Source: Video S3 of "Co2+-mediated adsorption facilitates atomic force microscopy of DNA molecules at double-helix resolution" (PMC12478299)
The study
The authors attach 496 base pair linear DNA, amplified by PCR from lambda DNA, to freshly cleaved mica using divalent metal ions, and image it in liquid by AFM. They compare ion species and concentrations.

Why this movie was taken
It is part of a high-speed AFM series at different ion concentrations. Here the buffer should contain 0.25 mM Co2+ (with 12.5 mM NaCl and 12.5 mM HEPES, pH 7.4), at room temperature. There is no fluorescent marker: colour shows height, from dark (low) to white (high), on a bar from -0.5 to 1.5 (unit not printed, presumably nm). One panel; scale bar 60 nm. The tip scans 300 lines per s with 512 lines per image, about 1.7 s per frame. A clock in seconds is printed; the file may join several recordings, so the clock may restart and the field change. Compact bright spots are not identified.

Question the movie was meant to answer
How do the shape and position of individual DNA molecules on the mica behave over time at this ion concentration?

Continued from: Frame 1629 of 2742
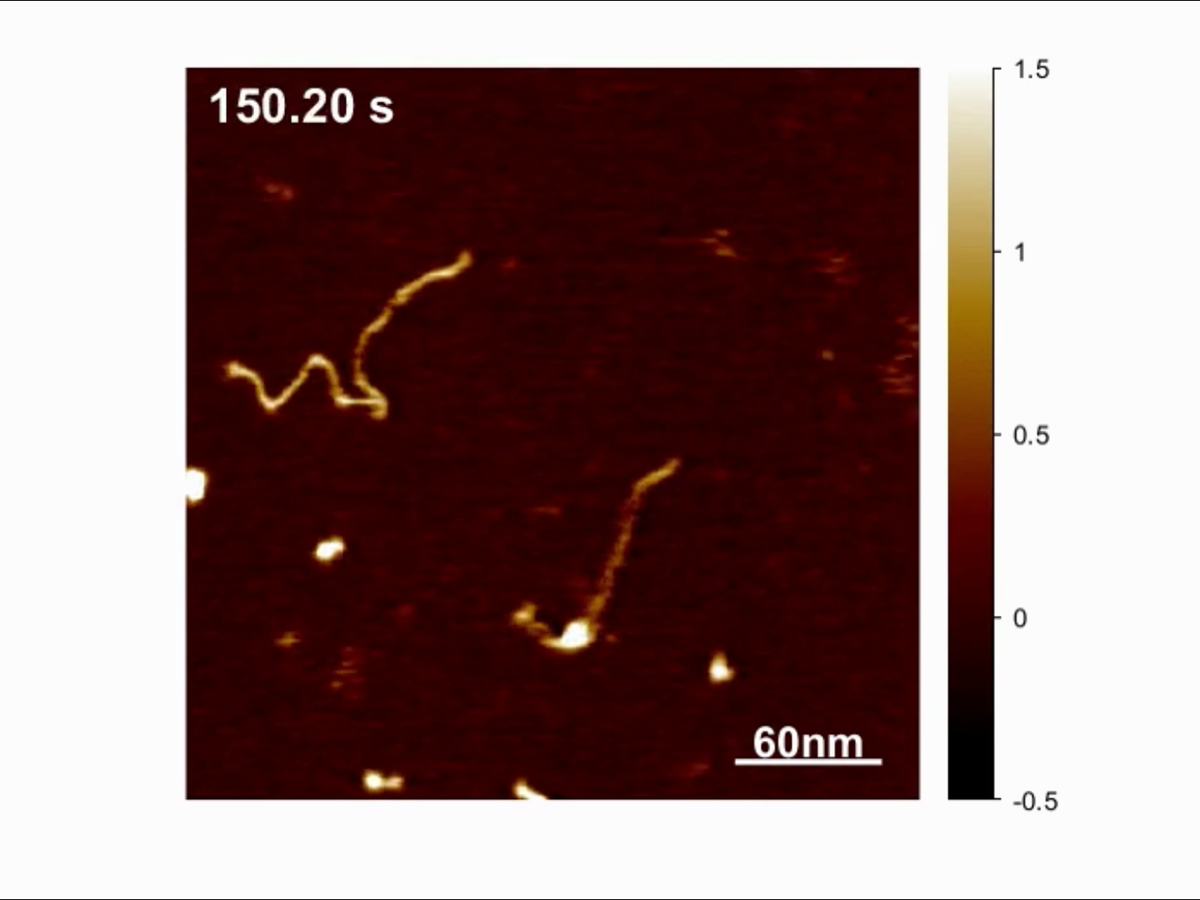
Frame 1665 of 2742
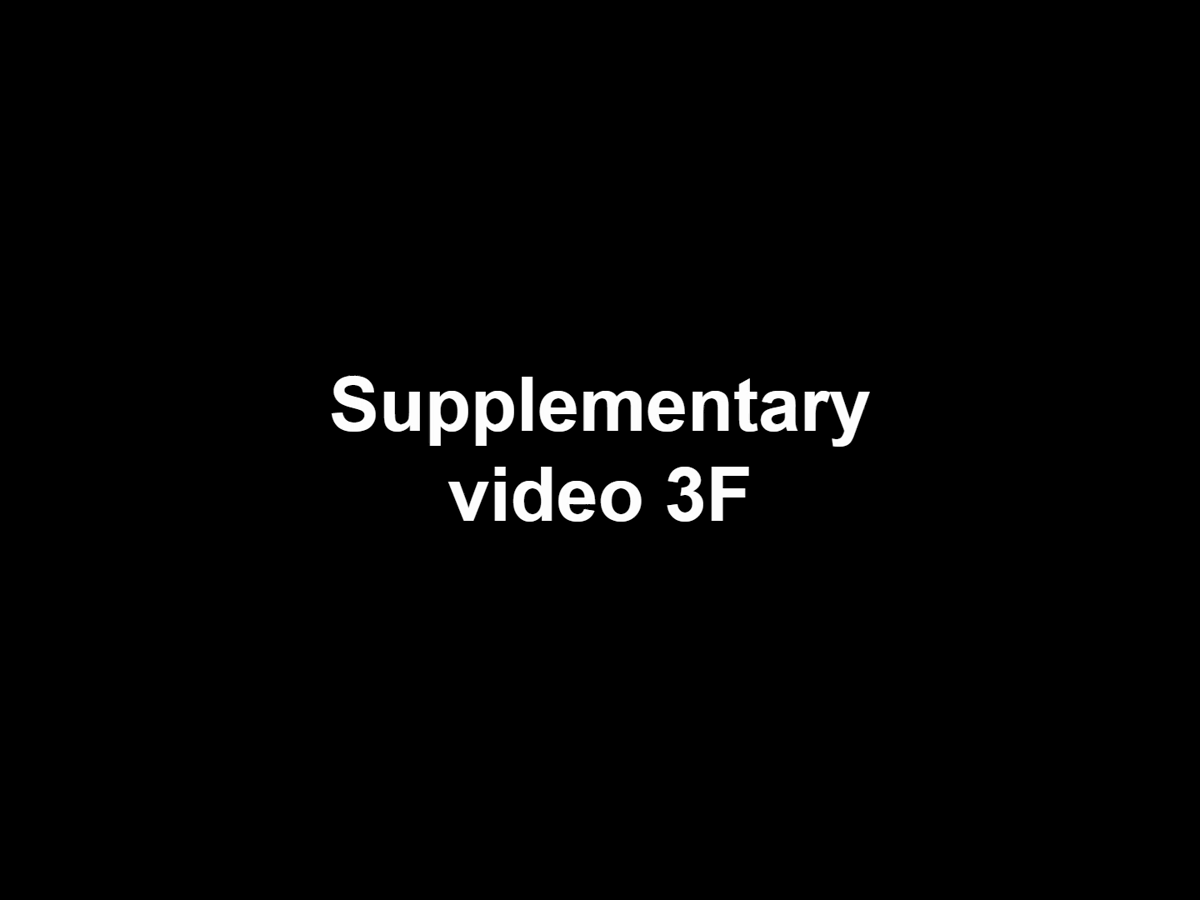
Both DNA molecules stay bound until this recording ends, at about 167 s, but the upper duplex briefly undoes its sharp corner. The corner is pointed at 158.7 s, opens into a blunt, hooked bend at 162.1–163.8 s, and is pointed again at 167.3 s. It therefore opens and closes within seconds at the same place, which fits a flexible spot or surface contacts that release and re-form better than a permanent fold. The rest keeps its overall course apart from the left end, which turns more steeply upward by about 162 s and ends hooked at 167.3 s, as expected where few Co2+ bridges hold a free end.

In the lower DNA, the short arm straightens by 153.6 s and stays extended, so it has probably gained contacts, though this lasts only about 14 s. The outer arm breaks up midway at 158.7 s and is stepped again near the tall spot by 167.3 s, while its tip stays within a few nanometres: the tip is held again and the stretch behind it is looser.

For nearly three minutes, neither molecule left the mica: local release combined with lasting attachment. The title card "3F" now starts another recording; it states no condition, so the same Co2+ concentration cannot be assumed.

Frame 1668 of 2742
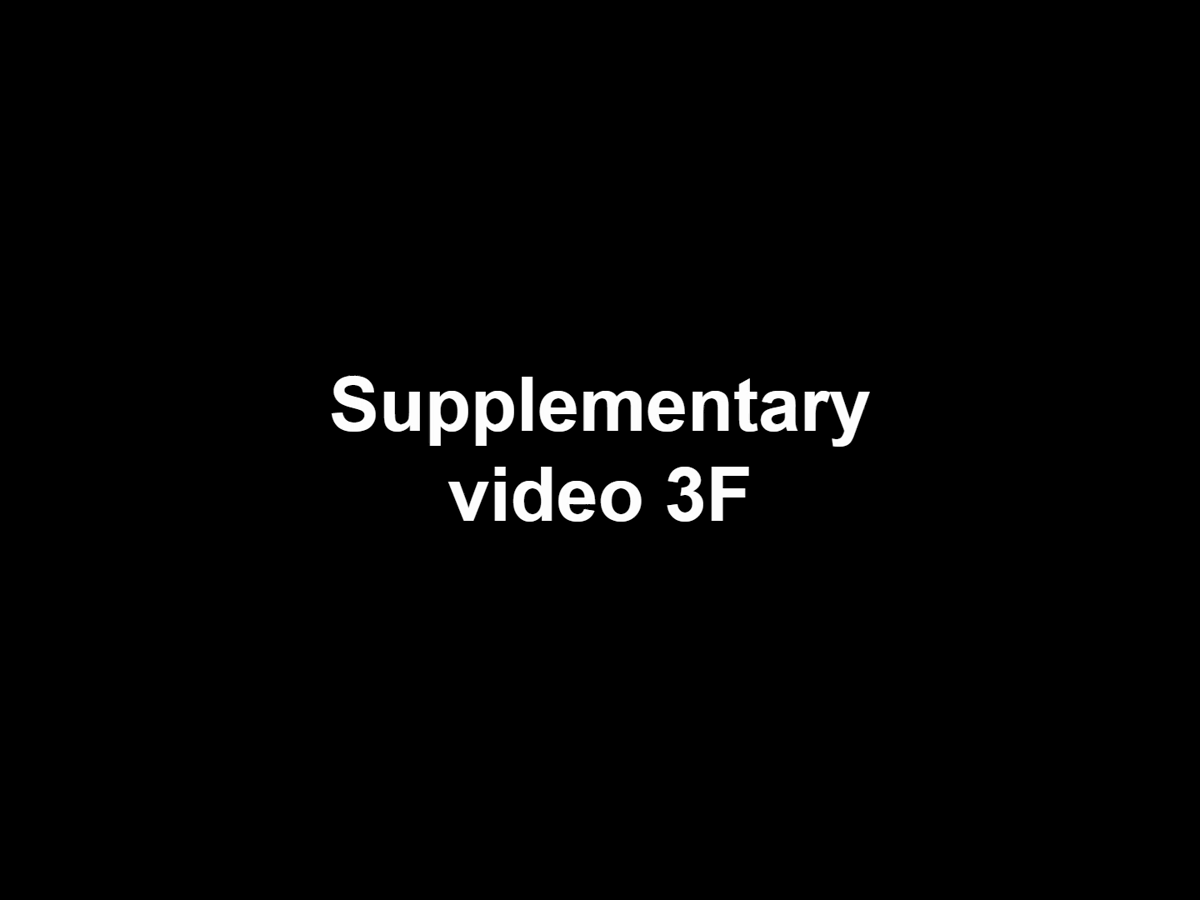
No DNA is imaged in this interval: the "3F" title card is still up, so it adds nothing about how the duplexes move or how firmly the ions hold them. The two molecules followed until about 167 s can't be assumed to carry over, because the next recording may show a different field, and the card gives no ion concentration.

The working picture therefore rests on the previous recording alone, where both duplexes stayed on the mica for nearly three minutes while bends, ends and loosely held stretches rearranged within seconds. Probably many weak Co2+ bridges shared the load, so losing a few freed a segment without releasing the molecule. The next molecules can test this: if it is general, their ends and unsupported stretches should also move more than their anchored corners.

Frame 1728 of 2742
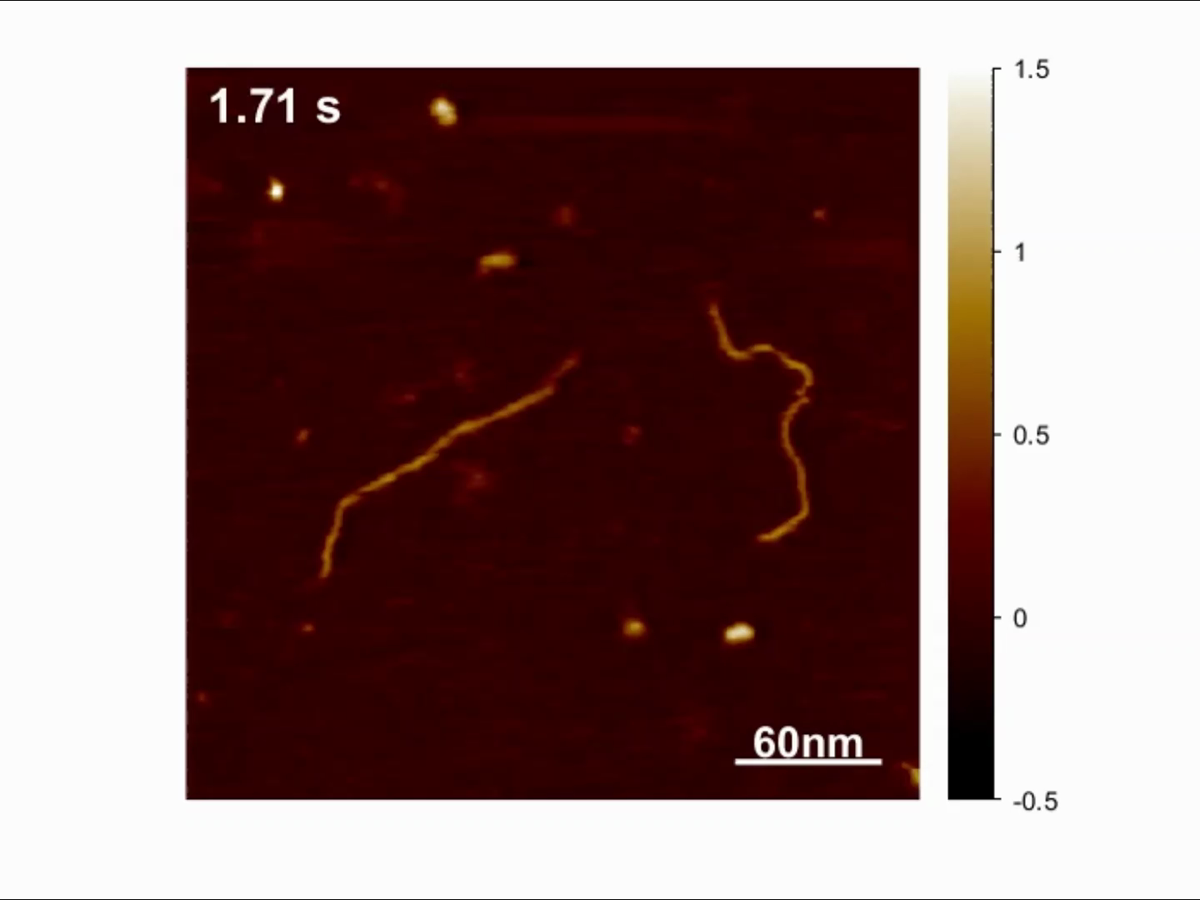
A new pair of DNA molecules is bound to the mica, firmly enough for the tip to trace each almost end to end. With the clock back at 1.71 s, new shapes and a different set of compact spots, this is probably another field, at an unstated ion concentration. The left duplex runs gently over about 110 nm, then turns at one corner; the right one winds through several tighter bends. A stiff polymer can settle in either shape, so the difference need not mean different attachment.

Both trace to only about 140–150 nm, short of the 169 nm expected. The left molecule's upper end looks thin and faint, and a haze lies beyond the right one's upper end, so loosely held, moving ends probably account for some of the shortfall; drift distortion, shorter fragments or a partial change in helix form could also contribute. The right duplex is ragged just below its sharpest turn, perhaps a weakly held stretch. One scan cannot show whether ends and such stretches move more than corners.

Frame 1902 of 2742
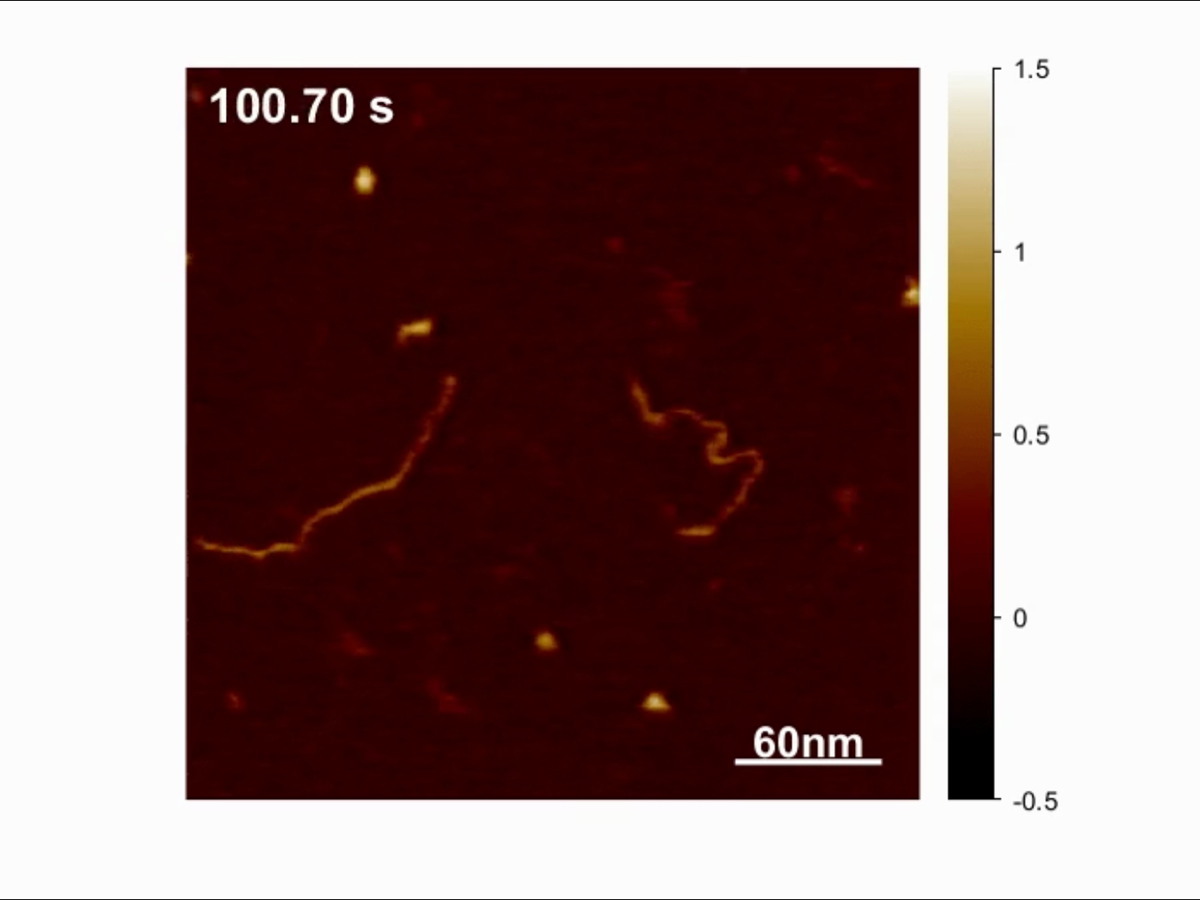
Both DNA molecules stay bound while part of each comes loose, so local release without detachment recurs in this recording. The left duplex's corner behaves as an anchor at first: after drift correction it stays within about 5 nm of one place until about 67 s, although it blunts from roughly 35° to 20–30° as the middle shifts about 7 nm. Near 70 s the lower arm breaks up and swings outward, bending at a new point closer to its end, so the old corner's bridges had probably let go and others formed. Corners hold for tens of seconds, then, but not for good. The upper end turns steeply up.

The right duplex largely keeps its shape until 70 s, apart from a frayed lower end. By 78.5 s that end has curled into a small loop, and by 100.7 s it sits about 30 nm nearer the nearly fixed upper stretch, with new tight bends between. End-to-end distance falls from about 97 to 64 nm while traced length stays roughly 130 nm, indicating bending rather than condensation. Bridges along the lower half probably released and re-formed. One compact spot also moves the same way after 70 s while others follow only the drift, so tip pushing may have helped.

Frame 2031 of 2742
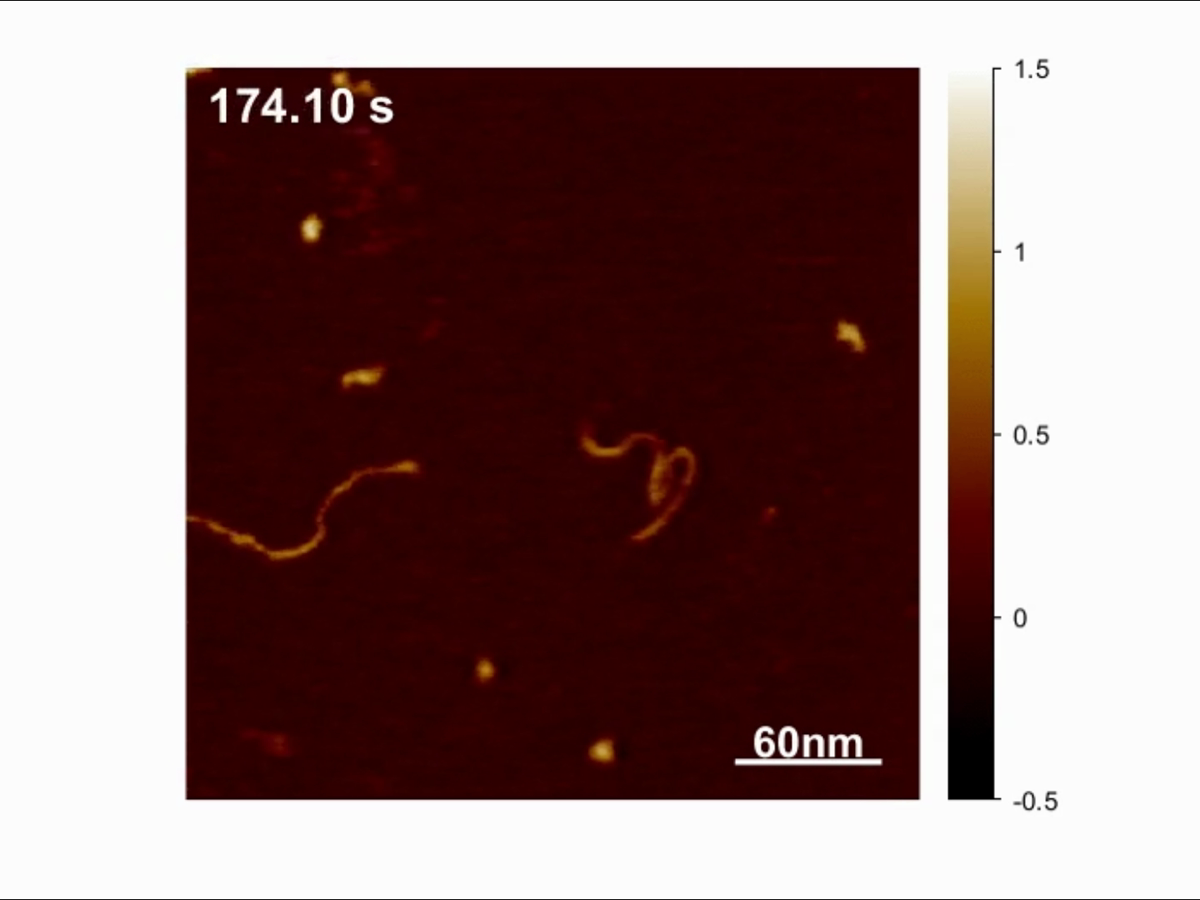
The right DNA first opens out, then folds its lower half into a compact hairpin, while its upper end holds after drift correction. By 126.3 s its tight new bends have relaxed and its lower arm hangs down, widening the end-to-end distance to about 80 nm, so the earlier crumpling was reversible. After 138.2 s the mid-molecule corner sharpens and the lower arm loops back. By 174.1 s the ends are only about 48 nm apart, yet traced length is still about 130 nm. The thick stretch is probably two adjacent duplex segments, not condensed DNA. Co2+, if present, could steady this contact, but surface bridges could hold the fold too.

The left DNA largely keeps its course until 148.5 s. By 163.8 s both arms have swung about its middle, the lower upward and the upper sideways, with a ragged stretch between that is clean again by 174.1 s: bridges probably released and re-formed. Its lower end leaves the field.

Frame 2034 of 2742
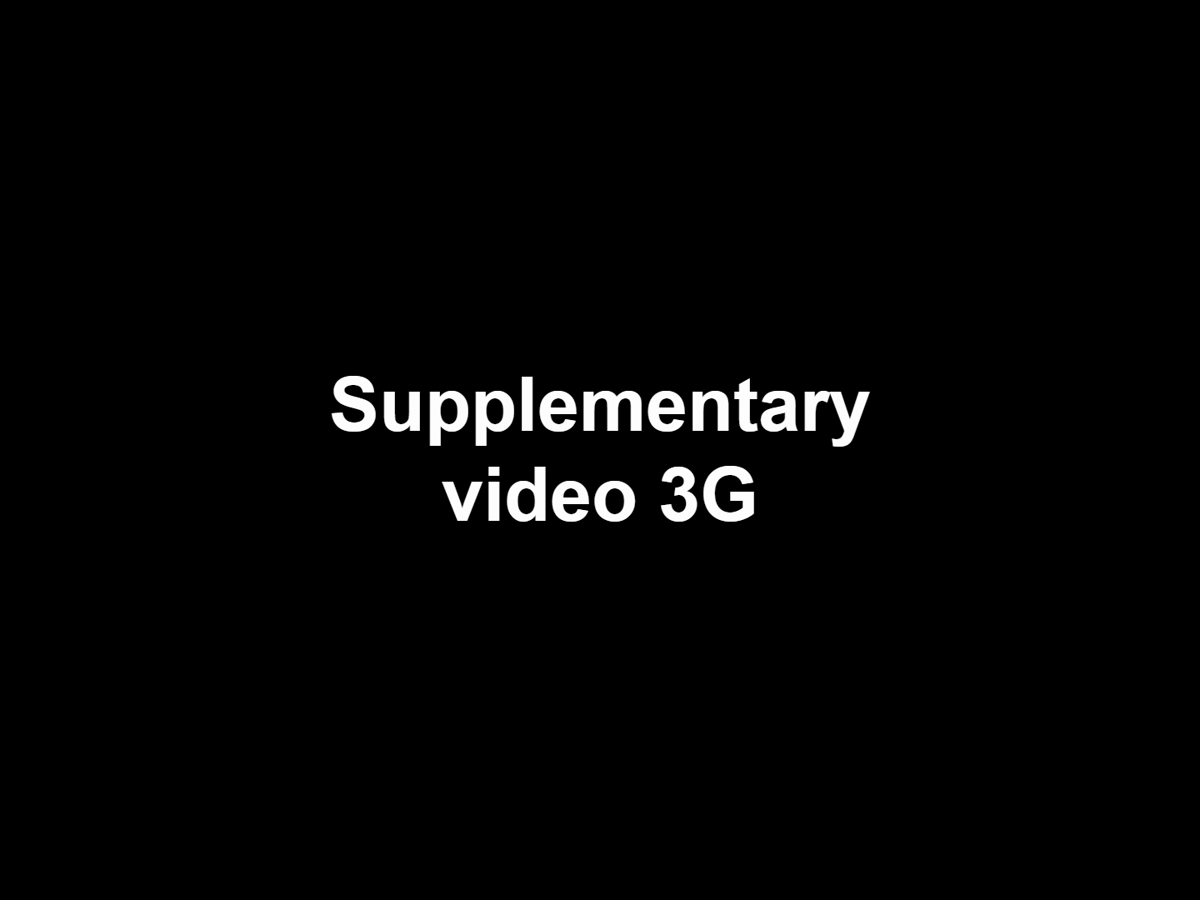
No DNA is imaged at this point: the "3G" title card ends the previous recording. The right duplex was last seen at 174.1 s, still folded into its hairpin, so whether that fold would have reopened, as its earlier crumpling did, is unknown. The left duplex was still bound too, though it ran out of the field.

Across the two recordings, four duplexes each stayed on the mica for nearly three minutes while stretches of them released, swung and settled again, with no clear sign of condensation. That fits many weak, exchanging ion bridges sharing the load, although tip pushing may have driven some of the moves. Which part of a molecule holds probably depends on where bridges happen to lie, since corners, ends and middles have all moved at some time. The card gives no ion concentration, so any difference in mobility in the next recording can't by itself be put down to Co2+.

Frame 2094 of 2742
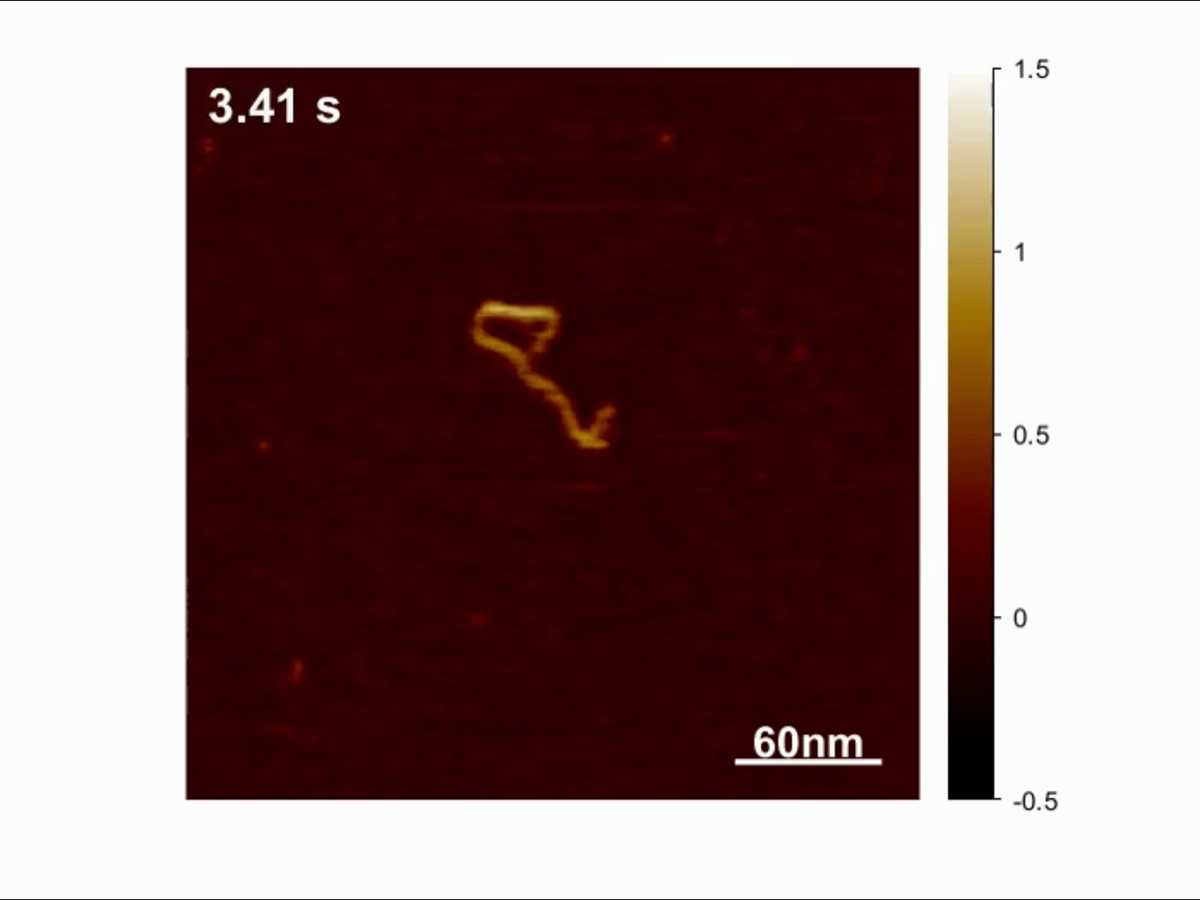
A single DNA molecule is now held on the mica, folded back on itself at one end. With a new shape at 3.41 s on a restarted clock, this is probably another field, still with no ion concentration stated. The upper part of the duplex closes, or nearly closes, a loop using about 75–80 nm. That is costly for so stiff a polymer, so surface bridges probably hold its sharp corners. Co2+, if present, could also help where the end approaches its own strand.

The other end looks forked. As before, one loose end caught in two positions, here perhaps within a tenth of a second, is likelier than branched DNA, though a tiny hairpin is possible.

The DNA traces to only about 135–145 nm. The loop's tall, thick top may hide a doubled stretch, or it may simply be lifted slightly or emphasized by lying along the scan lines. One scan can't show whether the loop lasts.

